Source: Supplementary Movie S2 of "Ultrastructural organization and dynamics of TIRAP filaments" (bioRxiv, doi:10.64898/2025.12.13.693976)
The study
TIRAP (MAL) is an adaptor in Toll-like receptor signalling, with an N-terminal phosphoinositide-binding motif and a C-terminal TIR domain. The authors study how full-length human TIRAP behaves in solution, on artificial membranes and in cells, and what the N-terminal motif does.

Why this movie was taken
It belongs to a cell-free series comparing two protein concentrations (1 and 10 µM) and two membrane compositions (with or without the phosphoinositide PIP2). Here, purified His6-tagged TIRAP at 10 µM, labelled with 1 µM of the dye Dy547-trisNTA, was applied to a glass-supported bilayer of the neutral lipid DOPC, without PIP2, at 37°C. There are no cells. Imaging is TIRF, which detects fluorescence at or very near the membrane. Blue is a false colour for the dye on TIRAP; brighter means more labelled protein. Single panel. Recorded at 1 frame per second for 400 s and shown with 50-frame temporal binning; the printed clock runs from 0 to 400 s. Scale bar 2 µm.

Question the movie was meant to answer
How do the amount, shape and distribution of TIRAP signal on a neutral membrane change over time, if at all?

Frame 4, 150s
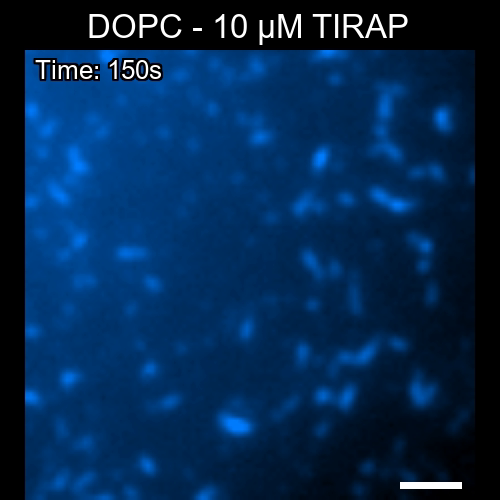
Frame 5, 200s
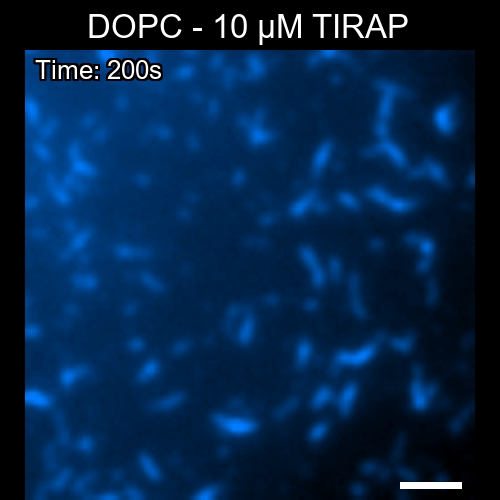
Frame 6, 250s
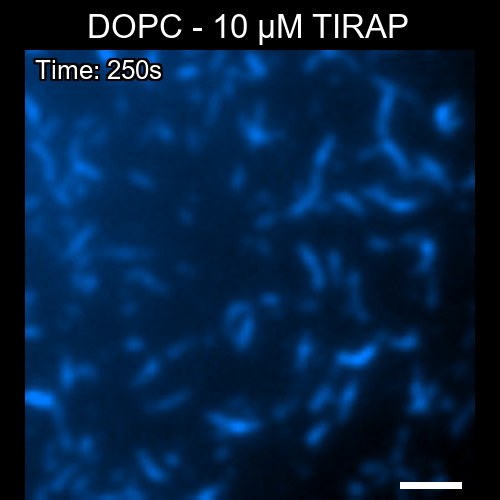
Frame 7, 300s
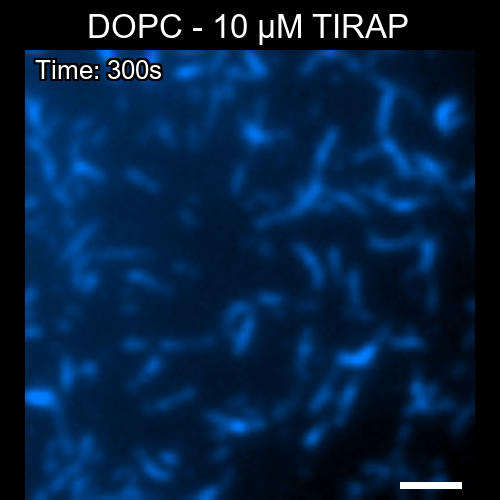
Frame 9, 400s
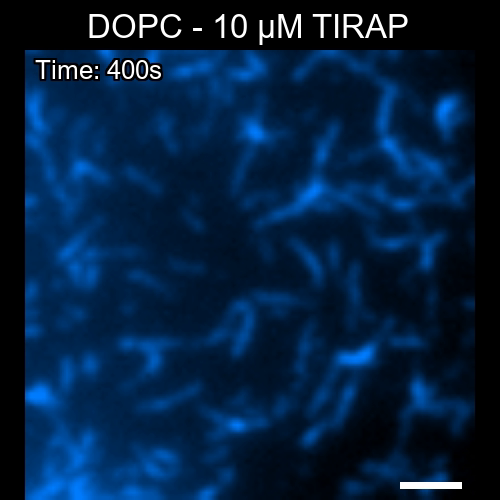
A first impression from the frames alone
Older TIRAP rods stall while younger neighbours keep growing, so the slowdown may belong to individual filaments rather than to an exhausted protein pool. Seen: the isolated rod grows from a punctum at 200 s to roughly 1.3 µm at 300 s, then hardly changes by 400 s. Two neighbouring small bodies, still compact or barely elongated at 250-300 s, become clear short rods by 400 s. Inference: if soluble TIRAP were running out, neighbouring ends should slow together. Local differences point instead to end capping, defective ends, poor contact with the bilayer or an age-dependent change in the filament. This would change how the late plateau is read, which the notes describe only as uneven. Only a few rods are involved, and faint tips may fall below the display range.

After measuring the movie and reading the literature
One TIRAP rod stops while two neighbours grow
On a neutral artificial membrane, one TIRAP rod stopped lengthening after about 350 s while two rods a few micrometres away, first seen at about the same time, kept growing at one end, so rods slow individually, but nothing shows that older rods are the ones that stall.

The first reader saw one TIRAP rod stop while two smaller neighbours kept lengthening, and proposed that older filaments stall. The stop is there in one rod of three, in its last interval. The age argument did not hold.

The tests that would settle the cause, tracking ends in the raw one-frame-per-second data and adding fresh protein after the stall, cannot be run here.

I fitted each rod as a blurred line segment with free brightness and local background. The oblique rod measured 1.22, 1.45 and 1.49 µm at 300, 350 and 400 s; the neighbours went from 0.62 to 0.95 and from 0.86 to 1.24 µm. So the oblique rod grew until 350 s, later than described, and over the whole 100 s it gained only a little less than its neighbours. In the last 50 s the gains were 0.04 against 0.10 and 0.28 µm. Synthetic rods of fixed length reproduced the neighbours' gains in 0 and 1 of 24 trials, and a rod truly growing 0.20 µm looked stopped in 1 of 24; errors do have a long positive tail. A dim continuing tip is not excluded.

The oblique rod is no older than one of its neighbours. Across eight isolated rods, growth falls with age at nominal significance, but the trend fails a permutation test at matched times and vanishes without one slow rod.

In the last interval two of six ends advance, one on each neighbour; four are still. A shared protein pool can slow everything, and mean growth does decline, but it does not easily stop one rod while another a few micrometres away extends. Only one end of six is seen to halt and restart, so switching is a reasonable inference and not a demonstration. In the PIP2 movie three of four chosen rods hold their length while the surrounding network doubles, though crowding could block them.

The source paper says filaments keep elongating to the end, masked by bleaching, and plots intensity and coverage only. Its DOPC intensity levels near 60 s and then falls, so there is no late length plateau to reinterpret. Its processed Movie S3 loses both neighbours at 400 s.

Independent stop-and-go growth is well known, nearest in prion fibrils, also in hydrophobin rodlets and actin; related MyD88 TIR strands regrow one way. What remains new is a thin, possible example in TIRAP.

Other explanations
1. Age-dependent stalling, as proposed (about 10%). For: pooled growth per 50 s falls with age (Spearman -0.44, nominal p 0.02; 27 non-independent intervals, 8 rods). Against: at matched clock time -0.37 (p 0.06; permuting birth times p 0.16), and -0.05 (p 0.83) without one slow rod, H. F, seen from 50 s, grew 0.29 µm in 250-300 s; the younger B grew 0.13.
2. Global slowing by loss of free protein (about 20% as main cause; a contribution is possible). For: mean gain falls from about 0.27 µm (200-300 s) to 0.12 (350-400 s, n=4), and 4 of 6 ends are still in the last interval. Against: C grows 0.28 µm in the interval in which A stops. Solution assembly is shown only after 15-60 min at 37°C, longer than this movie, but at conditions not matched to it. Soluble protein was not measured.
3. Growth continuing off the bilayer, or with dim or bleached subunits (about 15%). For: TIRF sees only the surface, label is 1:10, A dims from about 61 to 48 display units. Against: no full-brightness tip. A dim tip is not excluded.
4. Measurement noise or uneven background (about 10%). For: 5 of 24 static A-like rods read a false gain of 0.10 or more; B's gain of 0.10 is small. Against: C's gain is matched by 1 of 24 static rods, and B and C visibly lengthen.

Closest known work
Nearest: PMC10100569 (opened): single prion-protein fibrils in TIRF grow by 'stop-and-go', each stalling on its own, mostly from one preferred end. Same pattern; differs in being amyloid, hours long and with 114 traces.
PMC12912973 (opened): RolA amyloid rodlets in AFM; both ends alternate growth and pause, mean dwell about 60-75 s, with fast and slow ends.
PMC4375888 (opened): actin in TIRF; occasional barbed-end pauses and a non-elongating pointed-end state, shown not to be caused by surface or light.
PMC13276377 (opened): MyD88 TIR strands regrow in one direction only in AFM; nearest by protein family to B's one-ended growth; no pauses in the passages read.
PMC8110528 (abstract only): MAL TIR filaments, structural.
What is left as new: only that TIRAP may behave this way, on 3 rods in one field. Searches 20, 25 and 31 found no report of it, in openly available papers.

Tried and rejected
- Could not be run: restart after fresh protein, raw 1 frame/s tracking, soluble-protein measurement.
- Age effect: tested and not upheld.
- G, J, K, L, M, N, R were fitted but left out of the age test: crossing or packed neighbours give poor residuals or unstable lengths. D, F and S were dropped after 300 s and E after 250 s for the same reason; this thins late intervals to 4 rods and could bias them.
- 'Shrinkage' of E after 250 s is taken as a fit artefact.
- The first injection test had large scatter from patches touching real rods; repeated in quieter patches, where 1.8 µm rods still read up to 0.2 µm long.
- S3 lengths not used as evidence: segmentation drops real rods.
- Brightness over time not interpreted: per-frame display scaling.

